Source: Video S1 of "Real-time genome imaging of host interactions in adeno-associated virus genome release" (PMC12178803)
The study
The authors use a gene-therapy vector, self-complementary adeno-associated virus 2 (scAAV2), whose genome carries a DNA anchor sequence (ANCH) and an mCherry gene. They follow vector genomes in living cells by time-lapse microscopy and test host factors that may act on genome release from the capsid.

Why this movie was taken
It is part of the basic description of the imaging system, without inhibitors. Human U2OS cells stably expressing OR-EGFP were transduced with scAAV2-ANCH-mCherry (100 viral genomes per cell is stated for this experiment). Green is OR-EGFP, a bacterial protein that binds double-stranded ANCH DNA and accumulates on it, so an accessible vector genome can be seen as a small green spot; unbound OR-EGFP gives diffuse green. Magenta is mCherry made from the vector. Single panel, confocal, projected from nine optical sections covering 8 µm and adjusted to the central cell. The caption gives 1 h per frame over 30 h; this file has 28 frames and no printed clock, so the exact start time is unsure. Any triangles are the authors' annotations. Scale bar 5 µm.

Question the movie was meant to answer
When and where do vector genomes become detectable in a cell, what happens to them over time, and how does mCherry signal change?

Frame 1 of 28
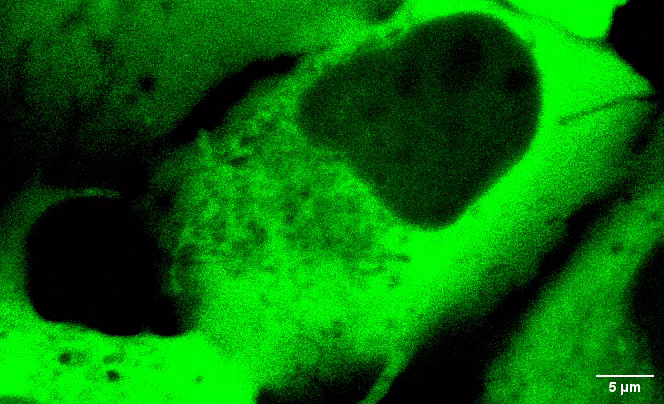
This U2OS cell is at the start of infection, with no vector genome yet detectable. It holds its OR-EGFP mostly in the cytoplasm, while the large nucleus is dim and contains a few still darker patches, probably nucleoli. The mottled zone beside the nucleus is probably crowded with mitochondria and other membrane organelles that exclude the soluble protein. Neighbouring cells express different amounts of the reporter.

From other work, AAV2 is endocytosed, travels toward the nucleus, escapes its endosome and enters largely intact through nuclear pores, so the genome is generally thought to be released inside the nucleus. The capsid shields the DNA until then. Once exposed, the two halves of a self-complementary genome can pair without second-strand synthesis, giving OR-EGFP the double-stranded ANCH sites it needs to accumulate as a spot. Transcription and translation of mCherry must follow, so the two signals separate genome accessibility from gene expression.

Here the nucleus shows no distinct spot and the cell no detectable mCherry. Capsids may already be inside the cell, even in the nucleus, but they are unlabelled. The dim nucleus is a good background for detecting released genomes; the bright, partly saturated cytoplasm could hide a weak spot.

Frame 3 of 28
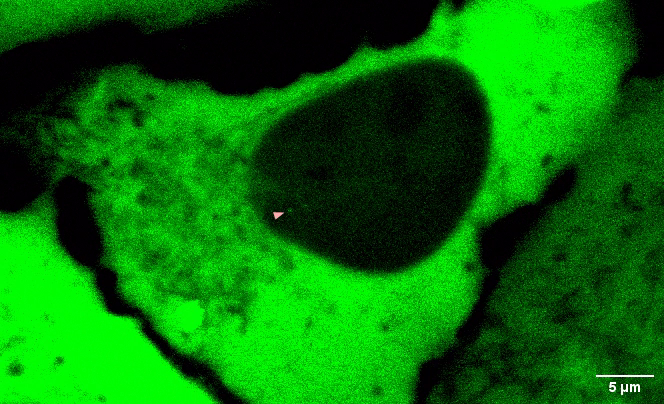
The first vector genome has probably become accessible inside the nucleus: OR-EGFP has gathered into a tiny, faint spot at the authors' arrowhead, a couple of micrometres inside the nuclear edge that faces the organelle-rich cytoplasm. No such spot stood out an hour earlier, so at least one capsid has probably exposed its DNA and the ANCH sites have become double-stranded within about that hour. A spot near the rim would fit release soon after nuclear entry, but in a projected view it could also lie above or below the nuclear interior. It is barely brighter than the noise, so its persistence in later frames will be the real test.

The cell shows no mCherry, as expected if transcription and translation lag behind exposure. The cell has also shifted and its nucleus has become smoother in outline, which probably reflects ordinary motility rather than infection.

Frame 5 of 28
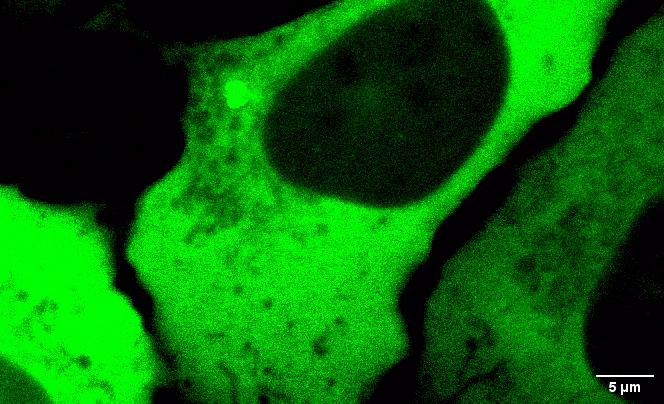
The accessible genome persists for at least one more hour and then almost fades from detection. OR-EGFP still marks a slightly clearer spot in the same part of the nucleus at frame 4, which strengthens the case that frame 3 was not noise. By frame 5 the authors' arrowhead is gone, but a speck barely above the noise remains within about 1 µm of where the genome should lie relative to the nucleoli, so it is probably still there. The genome may have drifted towards the edge of the imaged depth, lost bound OR-EGFP, or been partly packed into chromatin; one dim frame cannot separate these. No mCherry is detectable, so exposure has not yet led to visible expression.

Between frames 4 and 5 the cell also withdraws its side margin by roughly 10 µm, opening a gap to its neighbour, probably as adhesions release during migration. A body about 2 µm across, already in the cytoplasm at frame 3, moves closer to the nucleus. It is far larger than the nuclear spot, so it is more likely an OR-EGFP aggregate or an EGFP-rich compartment than a single vector genome.

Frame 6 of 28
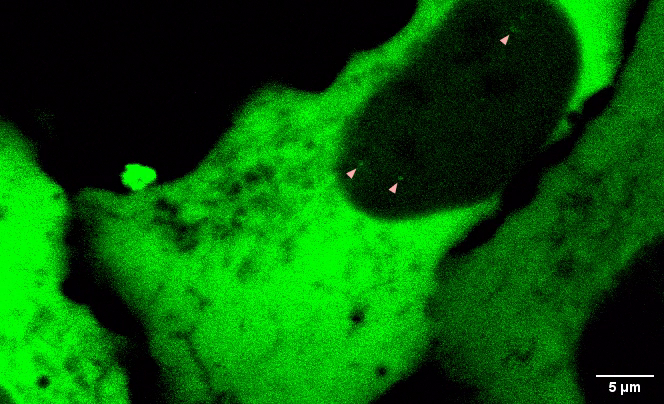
Several vector genomes now appear accessible in the same nucleus: OR-EGFP forms tiny spots at three authors' arrowheads, two within about 3 µm of the rim at the organelle-facing pole and one toward the opposite end. One of the pair at the pole lies where the first genome should be relative to the nucleoli, so that genome has very probably stayed accessible since frame 3 and has only brightened again. The others are well separated from it and are probably independently released genomes or small genome clusters, as expected if capsids uncoat asynchronously. All are barely above background, so the new sites still need to persist. There is still no detectable mCherry, so exposed DNA has not yet yielded visible protein.

The cell is also moving: its nucleus shifts by roughly 7 µm and elongates, while its margin re-extends toward the neighbour. A bright body like the earlier cytoplasmic one now sits at or just outside the cell edge. If it is the same body, the cell may have expelled it, or it may have been debris on the surface all along, making my intracellular reading less secure.

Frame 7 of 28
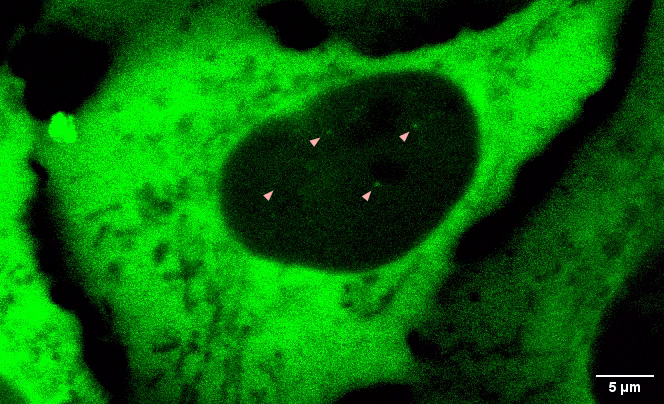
The nucleus probably now holds at least three accessible vector genomes. OR-EGFP forms two fairly distinct spots and a weaker third, while the authors' fourth arrowhead marks something I can barely separate from noise. The rise from three marked sites to four need not mean new release. One clear spot fits the site marked at the far end of the nucleus an hour ago, and the other lies near a weak, unmarked speck from that hour, so they may have brightened rather than just uncoated. A faint unmarked speck also sits near where the first genome should be. The two clearer spots lie about 5 µm or more inside the projected rim, one beside a dark, probable nucleolus. This weakens my idea that release favours the nuclear edge. In other work on wild-type AAV2, capsids accumulate in nucleoli and finish uncoating there (PMC9302821), but one neighbouring spot cannot show that here. There is still no detectable mCherry.

The cell has spread over much of the bare gap, and its nucleus has moved about 12 µm the same way, carrying the genomes with it. Part of the nucleus lay outside the field an hour ago, so the matches are only probable. The bright body stays at the cell's outer border, favouring surface debris or shed material over an intracellular aggregate.

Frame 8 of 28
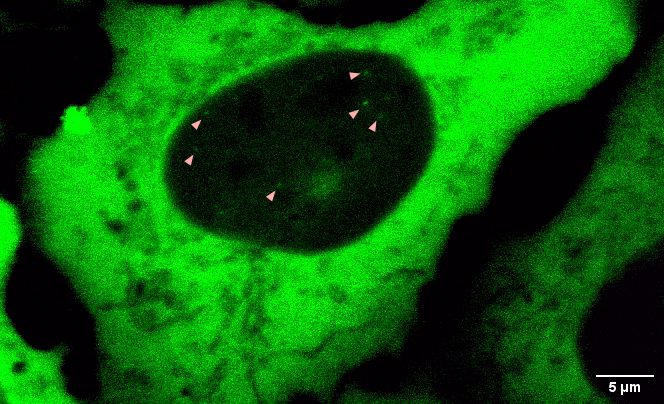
More vector genomes are probably becoming accessible, consistent with asynchronous uncoating. The authors now mark six sites in this nucleus, up from four, and OR-EGFP is clearest at one small, slightly elongated spot that fits one of the two clear genomes of the hour before. The other, beside the nucleolus, is not distinct now, so sites can also drop from view. Two weaker spots lie within about 4 µm of the clearest one toward the same nuclear end, two very faint ones sit near the opposite rim, and one lies more internally. Sites both near and away from the rim argue against a single preferred release zone, although the projection hides depth. The close group could be separate genomes released near one another or genomes that moved together; hourly frames cannot tell.

A broader, unmarked OR-EGFP haze about 3 µm wide also appears in the nucleus. It is too diffuse to be read as a genome spot, and may be cytoplasm in a fold or above the nucleus.

No mCherry is detectable in this cell, so its visible expression still lags exposure. The nucleus has moved roughly 5 µm, while gaps to both neighbours have widened, probably through continuing motility.

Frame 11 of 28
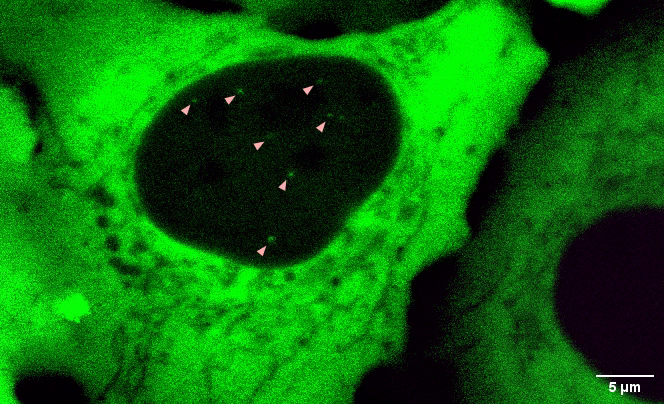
Several vector genomes now appear to persist in place rather than flickering in and out. After a dip to three marked sites at frame 9, the authors mark seven at both frames 10 and 11, and five of these keep roughly the same arrangement relative to the nucleus and its dark, probable nucleoli. Such limited movement suggests genomes confined by chromatin or another nuclear structure, although proof would need faster sampling. The two sites at the remaining end match poorly, so they may be newly exposed or simply back in detection. One arrowhead may mark two OR-EGFP spots about 1 µm apart.

The nuclear haze reaches the rim and fades by frame 10, when the nuclear edge there is indented, favouring cytoplasm in a fold over vector DNA.

This cell still shows no detectable mCherry. A neighbour with less OR-EGFP has begun to express the vector gene: its nuclear mCherry, though faint, rises every hour from frame 9 to 11 and roughly doubles over that time. Onset of vector expression therefore differs between cells.

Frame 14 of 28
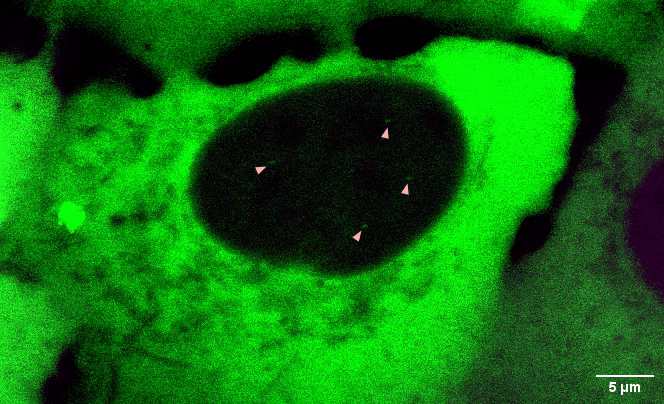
The accessible vector genomes persist, then dim more than they disappear. At frame 12 OR-EGFP forms sharper spots at six marked sites, five of which keep the earlier layout within the nucleus, strengthening the case for confined, long-lived genomes. Only three sites are marked an hour later, but weaker unmarked spots remain, one of them where a marked genome lay at frame 12. At frame 14 four faint sites are marked; the nucleus has hardly turned, yet only some of them match the hour before. Genomes may have moved toward the edge of the imaged depth or lost bound OR-EGFP through chromatin packing, transcription or degradation. A focus change could also contribute, because the cell has pulled back from a neighbour while its bright, organelle-poor cytoplasm broadens on one side, probably as it thickens there.

This cell still has no detectable mCherry. In the lower-reporter neighbour, nuclear mCherry keeps rising every hour, and by frame 14 it also fills the cytoplasm, as expected for a small protein that diffuses through both compartments. At frame 13 that nucleus shows one sharp OR-EGFP spot, probably an accessible vector genome in a cell already expressing mCherry.

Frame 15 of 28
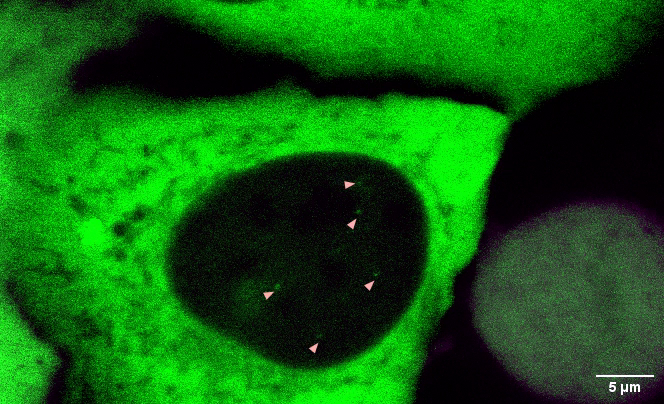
The neighbouring cell has rounded up and is very probably in mitosis. It is now a smooth body at least 17 µm across, with OR-EGFP and mCherry mixed throughout and no dark nucleus, as expected once the nuclear envelope has broken down. A dimmer band about 3 µm wide and several micrometres long crosses its middle, most clearly in mCherry. It has the shape and place of a metaphase plate of condensed chromosomes that exclude both proteins. DNA is not labelled, so this remains an inference, but rounding from stress or early death would not readily produce such a band. The cell's cytoplasm has pulled away from the central cell, leaving a wide gap. Its mCherry is now unmistakable, although rounding also thickens the cell and may exaggerate the rise.

The central cell stays flat and shows no detectable mCherry. The authors mark five faint OR-EGFP sites in its nucleus, up from four. Two sites keep roughly their earlier nuclear positions despite an approximately 8 µm nuclear shift, which favours persistent genomes; the others match less securely. The dark, probable nucleoli are also clearer, so focus may explain part of the preceding fade. A diffuse nuclear haze near one site is too broad to count as a genome spot.

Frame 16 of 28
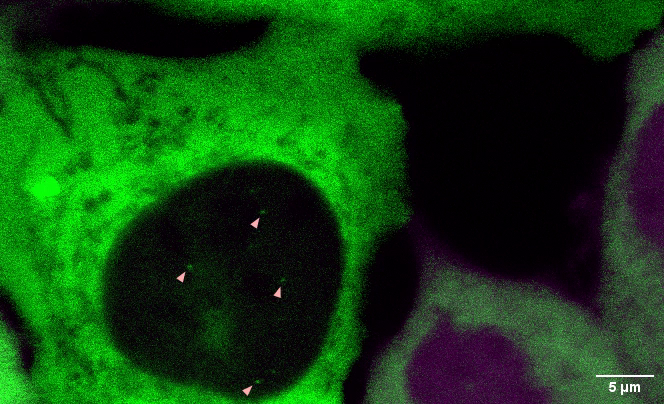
The rounded neighbour has very probably completed mitosis, making stress or early death much less likely. Two flattened cells with matching OR-EGFP and mCherry levels now lie where it was, each with a re-formed nucleus that again excludes most OR-EGFP. mCherry fills both nuclei, consistent with a small, freely diffusing protein, so vector product made before division was probably shared between the daughters. Whether they also inherited vector genomes cannot be seen, since neither nucleus shows a spot.

In the central cell, OR-EGFP marks four sites. Three keep roughly their arrangement as the nucleus moves about 6 µm and changes shape, and a faint unmarked spot fits a fifth site from the hour before, so losing an arrowhead need not mean losing a genome. The site near the rim matches poorly. This nucleus still lacks detectable mCherry: hours of genome accessibility have not yet yielded visible expression. The cell's thick, bright margin has thinned into a broader sheet, probably as it spreads.

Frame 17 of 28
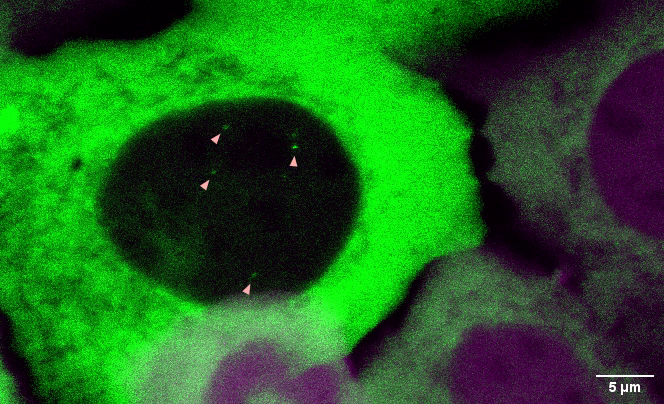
The accessible vector genomes persist for another hour as the central nucleus shifts about 7 µm and changes shape. OR-EGFP again marks four sites, and one is now the clearest in several frames, perhaps from better focus or more bound reporter. The site near the lower rim, which I had matched poorly, stays near it, and two other marked sites fit earlier ones less securely. A faint unmarked spot could be the fourth, leaving the remaining marked site as newly exposed or back in detection. This nucleus still has no convincing mCherry.

The two probable daughters keep their nuclear mCherry and spread. The central cell advances a broad, organelle-poor margin toward them, so the gap left by division has largely closed.

Another mCherry-positive cell has come into view and seems to overlap the central cell's edge. Its nucleus looks lobed, or may be two touching nuclei. The mCherry at that border therefore probably belongs to this neighbour, not to the central cell.

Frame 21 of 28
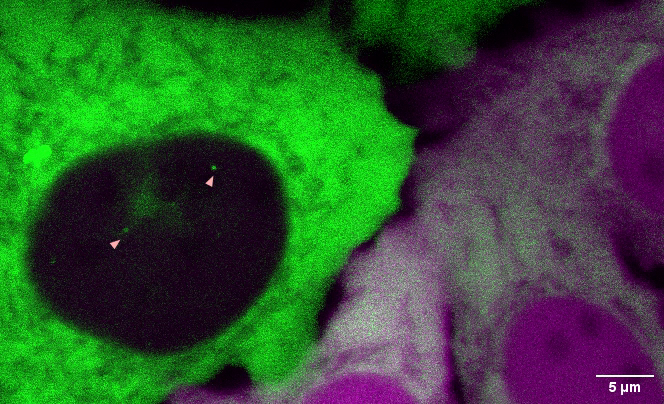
At least three vector genomes now look long-lived and confined. Three marked OR-EGFP sites keep almost the same layout from frames 17 to 20 as the nucleus shifts and turns slightly. By frame 21 two remain marked, still about 9 µm apart, and the one nearer the advancing edge is sharper. That brightening could reflect better focus or more bound reporter. The marked count falls from four to two, but lost arrowheads need not mean destroyed DNA. The third site would now lie behind the nuclear haze, and an unmarked spot near the opposite rim holds its place from frames 19 to 21, so it is probably another persistent genome. The broad haze near the upper nuclear edge again fits a fold better than a genome.

This cell has probably begun to express mCherry. Its faint nuclear signal rises every hour, is weaker in the probable nucleoli from about frames 18–19, and by frame 20 is about three times that of the cell-free gap farthest from the positive neighbours. Stray light from those neighbours would not readily give this pattern. The neighbours' mCherry clearly strengthens in nuclei and cytoplasm, consistent with continuing production of a stable protein. The neighbour with the lobed nucleus probably had one nucleus all along: a single oval appears there an hour later as the cell flattens.

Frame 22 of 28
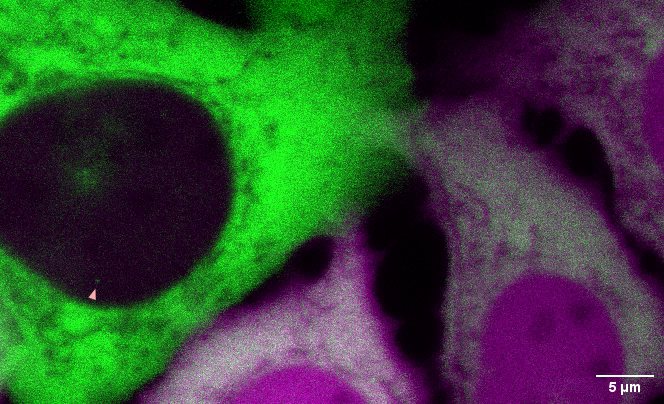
The central nucleus now has only one marked vector genome, a faint OR-EGFP spot within about 2 µm of its lower rim. It fits neither site marked an hour ago, but lies where a weak unmarked spot sat near that rim at frames 19 and 20, so it is probably that genome back in view rather than newly exposed DNA. The two earlier marked genomes have dimmed, but faint spots remain within about 1 µm of their expected positions, one of them inside the haze. The recently sharpened genome has therefore probably lost focus or bound reporter rather than been degraded. The nucleus has moved about 6 µm and its far edge is cut off, which hides the genome seen near that side.

The diffuse haze persists but now lies well inside the nuclear outline, consistent with a deep fold or cytoplasm above or below the nucleus.

Nuclear mCherry rises again, by about a fifth in an hour, and is several times higher than in the cell-free gap farthest from the positive neighbours. That favours real, still low expression over stray light.

The mCherry-positive neighbours have partly separated, opening rounded gaps. The central cell's margin dims toward its tip, probably thinning while it stays in contact or overlaps with them.

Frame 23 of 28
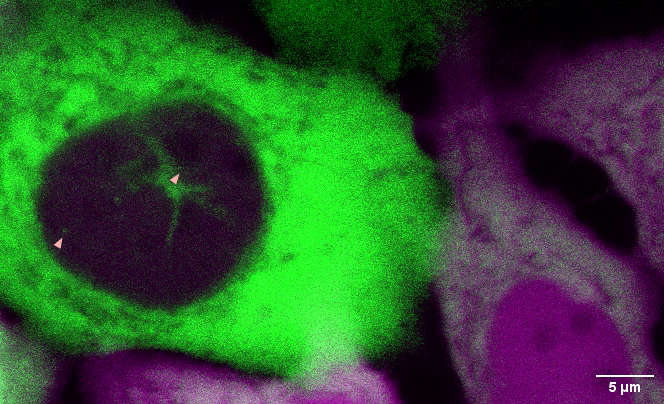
The central nucleus has probably wrinkled. The diffuse OR-EGFP haze has resolved into thin branches meeting at a hub, far too long and connected for single vector genomes. They fit nuclear-envelope folds filled with reporter-rich cytoplasm, supporting the fold interpretation. The nucleus looks somewhat shorter while the nearby cytoplasm is bright and broad, so the cell may be thickening and slackening the envelope; clearer focus could also sharpen the branches.

The authors mark two genome sites, up from one. OR-EGFP forms a faint spot near the rim. The nucleoli show that the nucleus has hardly turned, so this is not the previous hour's site; it may be the rim genome from the side that was out of view. The other marked site lies beside the branches, where a fold could mimic or hide a genome. A small unmarked spot lies close to where the long-lived internal genome should be, so that genome has probably persisted too.

Nuclear mCherry rises by about a quarter within the hour. The smaller nuclear outline may concentrate it a little, but the hourly increase supports continuing expression. The cell's margin has filled much of the former gap; mixed signal at its lower edge probably reflects overlap with the mCherry-positive neighbour.

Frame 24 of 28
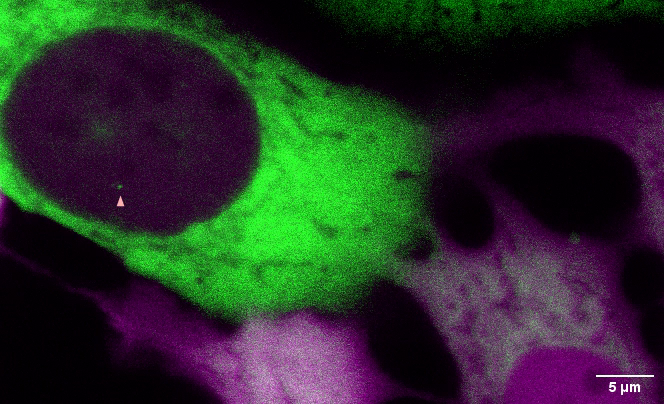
The central nucleus has probably smoothed out its envelope: the branched OR-EGFP network is gone within an hour, leaving only a soft patch, while the nucleus is about 2 µm wider and more evenly oval. Such rapid loss supports a reversible fold, smoothed as the cell spreads or tension returns, though a focus change could hide remaining branches.

OR-EGFP marks one vector genome, a compact spot about 3 µm inside the lower rim and clearer than either site marked an hour ago. The nucleus has not turned, so it fits neither of those sites. It lies within 2–3 µm of where the lower-rim genome of frame 22 should be relative to the nucleoli, so it may be that genome back in view, though newly exposed DNA remains possible. The site marked beside the branches has not reappeared, leaving its identity open.

Nuclear mCherry looks slightly stronger, clearly above the cell-free gaps and weaker in probable nucleoli. That favours genuine low expression over stray light, though it remains less than half the level in the most strongly expressing neighbour's nucleus. Neighbouring cells have retracted, widening the gaps between them.

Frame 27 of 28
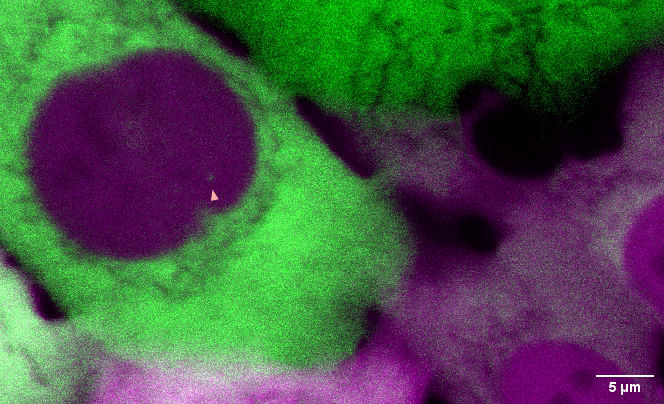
The central cell is now clearly expressing the vector's mCherry gene. Its nuclear signal continues its hourly rise, by roughly a fifth each hour, and is unmistakable by frames 26–27, still weaker in the probable nucleoli, while mCherry reaches a similar level in the OR-EGFP-rich cytoplasm. This steady rise in both compartments fits accumulating protein, and makes the faint signal from about frame 19 very likely to have been real expression. Nuclear size barely changes, so shrinkage does not explain the increase. Visible expression therefore trails the first probable genome spot by roughly 16 hours.

OR-EGFP marks just one vector genome each hour. Between frames 25 and 26 the whole nucleus turns by about 60°, as its set of nucleoli shows, and the spot turns with them to within about 1 µm, ending near an indented part of the rim. It is therefore probably one genome held in the same nuclear neighbourhood from frame 24 to 27, dimming on the way. Nuclear turning is common in cultured cells and here need not reflect infection. mCherry rising while few spots remain shows that spot number does not track expression: transcribed genomes may bind too little reporter to see, and stable protein also accumulates.

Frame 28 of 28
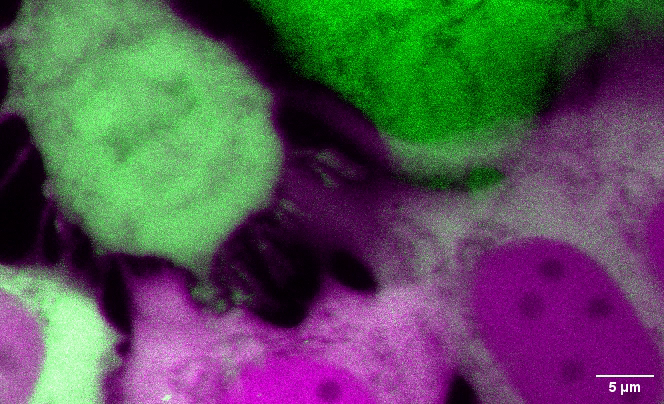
The central cell has very probably entered mitosis. Within an hour it has rounded into a body about 20 µm wide, and its OR-EGFP-poor nucleus is gone. OR-EGFP and mCherry now mix throughout the cell, as expected after nuclear-envelope breakdown. A jagged, dimmer band about 10 µm long crosses its middle, clearest in mCherry, and probably marks condensed chromosomes excluding both proteins, although DNA is unlabelled. The broad margin has pulled in, leaving thin strands and small OR-EGFP-containing remnants on the vacated ground, probably retraction fibres and pieces of cytoplasm left at old adhesions. The earlier neighbour rounded with a similar central band and then became two cells, which favours division here, but the movie ends before this cell divides.

No vector genome spot can be seen or is marked. Cytoplasmic OR-EGFP flooding the former nuclear space would hide one, so this says nothing about genome loss. In other work, AAV vector genomes persist mainly as episomes and are diluted by division (PMC9583144). The cell's mCherry remains, but rounding thickens it, so its level cannot be compared with the hour before.

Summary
ScAAV2 capsids hide their DNA until uncoating. OR-EGFP then binds the exposed double-stranded ANCH sites as a nuclear spot, and mCherry reports expression of the vector gene. Times here count from the first frame, since the infection time is unsure.

The central cell starts with no visible genome or mCherry. A faint, probable first genome appears at about 2 h (frame 3) and can be followed to 5 h (frame 6). Marked sites fluctuate but reach seven by 9–10 h (frames 10–11), suggesting asynchronous uncoating. Several sites keep their layout for hours, then dim; one or two are marked from 20 h (frame 21), though weak unmarked spots often remain.

A neighbour's nuclear mCherry begins to rise at about 7–8 h (frames 8–9). That cell rounds up with a probable metaphase plate at 14 h and has very probably divided by 15 h (frames 15–16). The central nucleus carries faint mCherry from about 18–19 h (frames 19–20), which rises every hour and is unmistakable by 25–26 h (frames 26–27). At 27 h (frame 28) the cell rounds, OR-EGFP floods its former nuclear space and a probable band of chromosomes crosses its middle, so it is very probably in mitosis.

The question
Partly answered. Vector genomes become detectable inside the nuclear outline from about frame 3, both near the rim and deeper. Spots are clearest at frames 7–12, and frames 3–6, 10–12, 17–22 and 24–27 show some persisting for hours. Later spots are fewer and dimmer, but lost arrowheads often do not mean lost genomes; lost focus, weaker reporter binding, chromatin packing and degradation cannot be separated. Cytoplasmic release cannot be excluded, because bright OR-EGFP could hide it.

mCherry is answered more clearly: nuclear signal above baseline increases about sixfold from frame 19 to 27, starting about 16 h after the first probable spot, and appears earlier in neighbours. A still smaller rise from about frame 10 cannot be separated from neighbours' light. Spot number does not track expression. This is essentially one closely followed cell, with weak spots and hourly sampling.

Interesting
First, several genomes keep their arrangement relative to the nucleoli as the nucleus moves (frames 10–12 and 17–20), and the late genome turns with the nucleus when it rotates by about 60° (frames 25–26). They may be tethered to chromatin or another nuclear structure. I am fairly confident that they are confined, less so of the tether; three-dimensional tracking every few seconds with labelled chromatin would test it.

Second, cells differ in expression: some neighbours with little OR-EGFP express mCherry earlier and more strongly than the central cell, and one of them shows a nuclear genome spot while already expressing (frame 13). Bound OR-EGFP might hinder transcription, or vector dose or cell cycle might differ. Confidence is low, as a bright OR-EGFP cell at frame 28 has a clearly mCherry-positive nucleus. Sorting cells by OR-EGFP level, with parental U2OS cells as controls, and measuring vector genomes and mRNA would test it.

Third, the central nucleus shows a branched OR-EGFP network at frame 23 that is gone an hour later. It probably reflects reversible envelope folding as cell tension changes, and could hide or mimic genome spots. I am fairly confident of folds, less of the cause; a lamin label with faster z-stacks, plus controlled changes in cell spreading, would test both.

